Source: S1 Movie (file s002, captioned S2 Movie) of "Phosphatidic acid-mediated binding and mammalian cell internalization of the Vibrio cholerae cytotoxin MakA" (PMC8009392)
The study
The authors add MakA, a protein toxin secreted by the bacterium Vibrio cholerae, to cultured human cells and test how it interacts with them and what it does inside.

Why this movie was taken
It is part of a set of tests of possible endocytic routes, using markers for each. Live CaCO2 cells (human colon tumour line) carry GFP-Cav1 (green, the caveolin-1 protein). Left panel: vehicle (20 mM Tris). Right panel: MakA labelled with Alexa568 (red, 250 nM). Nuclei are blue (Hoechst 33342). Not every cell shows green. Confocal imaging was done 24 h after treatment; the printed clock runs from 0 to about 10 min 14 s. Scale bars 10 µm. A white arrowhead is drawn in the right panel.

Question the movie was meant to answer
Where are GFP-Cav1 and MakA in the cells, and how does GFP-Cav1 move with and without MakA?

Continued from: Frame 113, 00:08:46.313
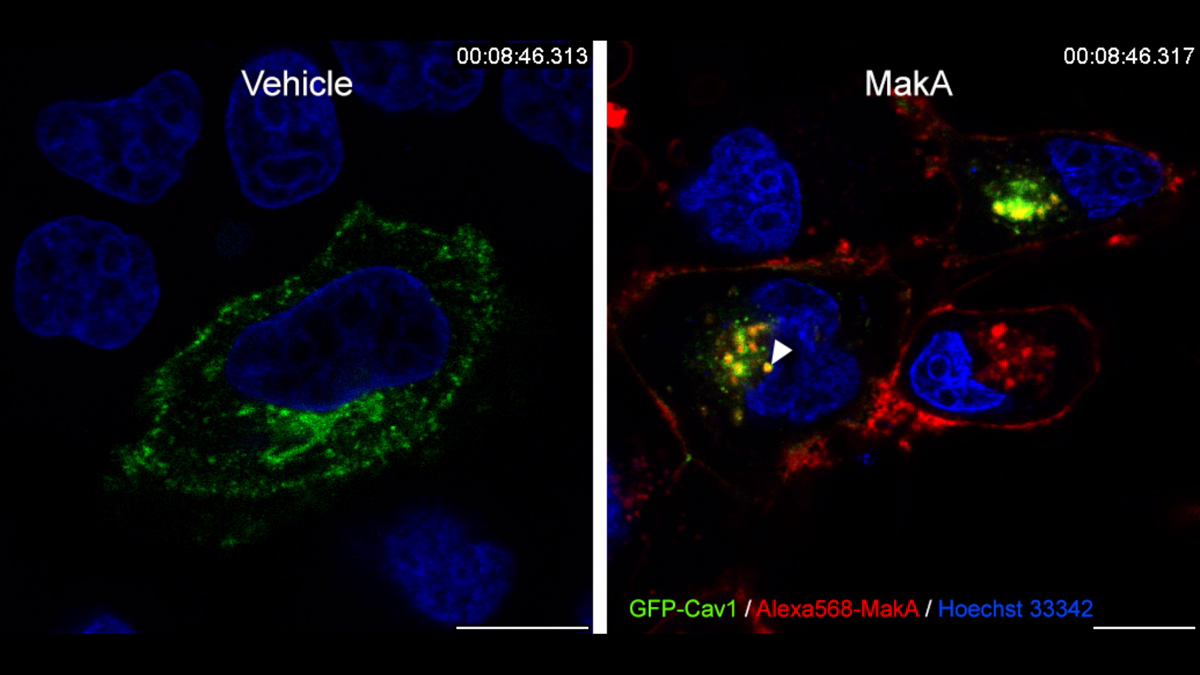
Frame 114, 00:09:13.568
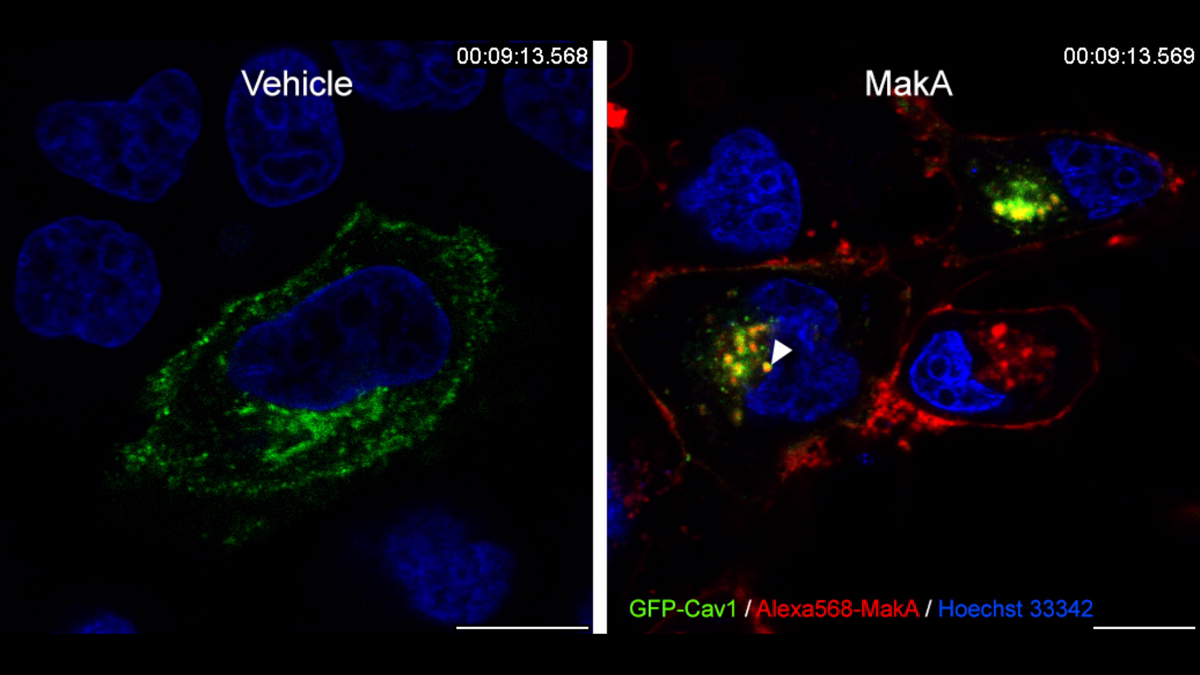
The vehicle cell's juxtanuclear caveolin pool settles into one layout for 27 s. Its outer arm still runs about 4 µm from the same root, with its free end within roughly half a micrometre of its earlier place and much the same width, about 0.7 µm. The diffuse patch nearer the nucleus partly resolves into a short streak along the nuclear edge, and the root becomes blockier. Probable Golgi or recycling membranes thus alternate between quicker rearrangement and relative rest, unless small focus shifts account for some of this. Cytoplasmic spots and beads on the upper rim form a new pattern, while a spot in the faint lower fringe stays put.

In the MakA-treated cells, both mixed clusters and the arrowhead body hold position. The small GFP-Cav1 spot on the arrowhead cell's lower membrane also persists, as expected of anchored caveolae, so some surface caveolin seems to remain stable despite toxin. Because the vehicle's large structures were also fairly steady, this interval adds little evidence for toxin-slowed motion.

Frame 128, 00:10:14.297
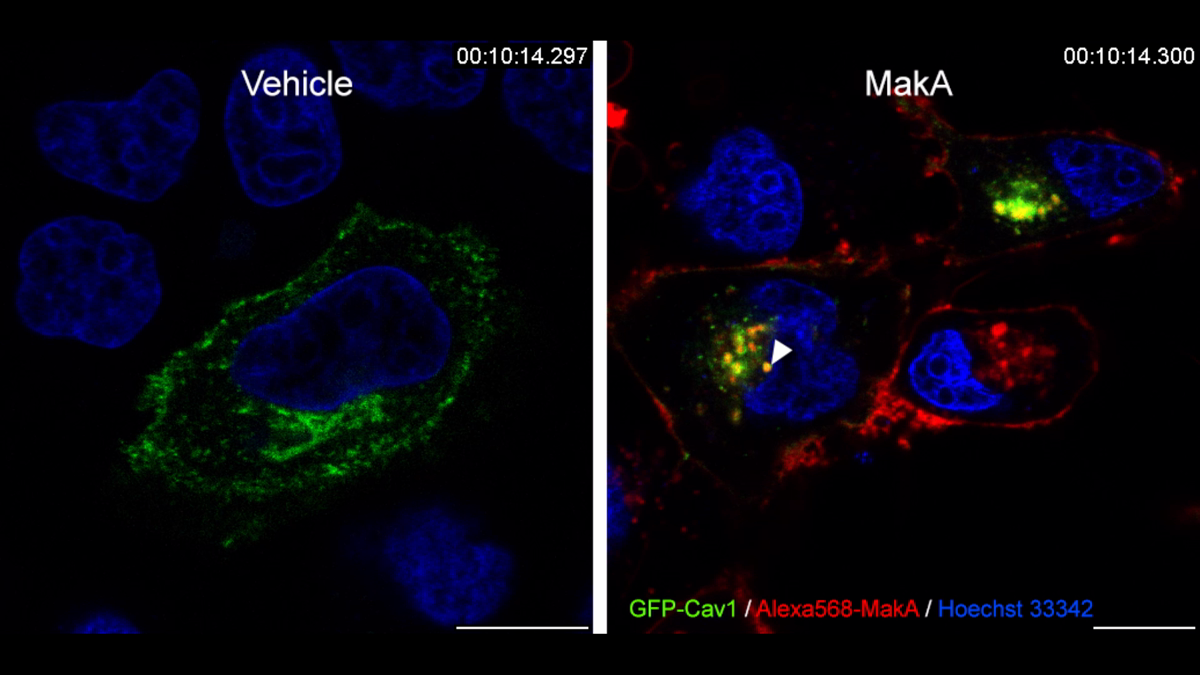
The vehicle cell's juxtanuclear caveolin pool keeps its outer arm and root for another minute. The arm slims briefly, then broadens slightly, while the space between it and the nuclear edge stays dark and the opposite lobe still reaches along the nuclear edge. The same two-armed plan, a strand and a nuclear-edge patch around a darker gap, has returned or persisted through much of the recording, so the probable Golgi or recycling membranes flex around a lasting scaffold rather than being rebuilt. Cytoplasmic spots rearrange within the persisting surface rim. The lower fringe stays faint, at about a fifth of its starting signal.

In the MakA-treated cells, both mixed clusters and the arrowhead body remain confined, and the small surface GFP-Cav1 spot persists.

Over ten minutes, caveolin is mainly at the surface, in cytoplasmic spots and in a flexible juxtanuclear network without toxin, but mainly in slow, partly MakA-containing, probably endolysosomal bodies with it. The movie supports shared destinations; it does not establish caveolar entry or toxin-caused slowing.

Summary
Caveolin-1 normally builds caveolae at the cell surface and is supplied through internal membranes. In the vehicle cell (0:00–10:14), GFP-Cav1 marks the surface, cytoplasmic spots and a juxtanuclear pool, probably Golgi or recycling membranes. Small spots rearrange between time points, whereas one bright spot on the lower margin holds its place for over four minutes. The pool deforms around a lasting plan, a strand and a nuclear-edge patch framing a darker gap: gap nearly filled at 5:24, fork at 7:25, long arm from about 8:13. A streak beside it persists from 0:40 to the end. The cell also moves: its lower-left tip draws in by about 3 µm, its nucleus shifts about 1.5 µm, and its thin lower fringe loses almost four-fifths of its GFP while the pool loses a fifth. Retraction, slow focus drift and bleaching probably all contribute.

After 24 h of toxin, MakA lines cell surfaces and fills internal bodies. Both GFP-Cav1 cells hold about nine-tenths of their caveolin in juxtanuclear clusters, about half of it where MakA is strong. These bodies are probably endolysosomes, since juxtanuclear MakA bodies carry Lamp1 in the companion movie. The clusters keep their arrangement for ten minutes; the arrowhead body moves about 0.8 µm, together with its nucleus, and retains both proteins as GFP slowly fades. A neighbour without visible GFP-Cav1 holds similar MakA bodies.

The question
The movie answers partly. Location is clear in these cells: without toxin, GFP-Cav1 is at the surface, in spots and in a juxtanuclear pool; with MakA it is mostly juxtanuclear, and part of it overlaps the toxin (0:00, unchanged in kind at 10:14). Motion differs too. After drift is removed, patterns about five and a half minutes apart correlate at 0.95–0.99 in the treated clusters and 0.82 in the vehicle pool. Fine GFP-Cav1 spots around the arrowhead cluster also keep their pattern better (0.85) than vehicle cytoplasmic spots (0.62), so compartment size is not the whole explanation. However, the panels differ in magnification, brightness and probably noise, and spots cannot be tracked at 13–27 s spacing. With one vehicle cell, two treated cells and no pre-treatment recording, neither toxin-caused slowing nor entry through caveolae is shown.

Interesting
1. In both treated cells the cluster travels with its nucleus, about 0.8 µm in the arrowhead cell and about 1 µm in the upper one, whereas the vehicle pool lags its nucleus by about 1.2 µm. This could mean different nuclear coupling, or just cell migration. Confidence: moderate for the movement, low for the meaning. Test: track nucleus, centrosome and caveolin in many cells, with and without nocodazole.

2. Cav1-rich, MakA-rich and mixed bodies coexist in the arrowhead cell, suggesting partial convergence of separate routes. In other work MakA binds cholesterol and forms cholesterol-rich endolysosomal aggregates (PMC9536202), so cholesterol could gather or hold caveolin there. Confidence: moderate for the mosaic, low for the routes and the cholesterol link. Test: pulse MakA and image from the first minutes with Rab5, Rab7, Lamp1 and a cholesterol probe; repeat in caveolin-1 or cavin-1 knockouts.

3. MakA bodies sit in the concavity of the GFP-negative neighbour's nucleus, which stays indented throughout. They may press on it, or occupy an existing notch. Confidence: low. Test: score nuclear shape against MakA load over time, using washout and a dynein inhibitor.

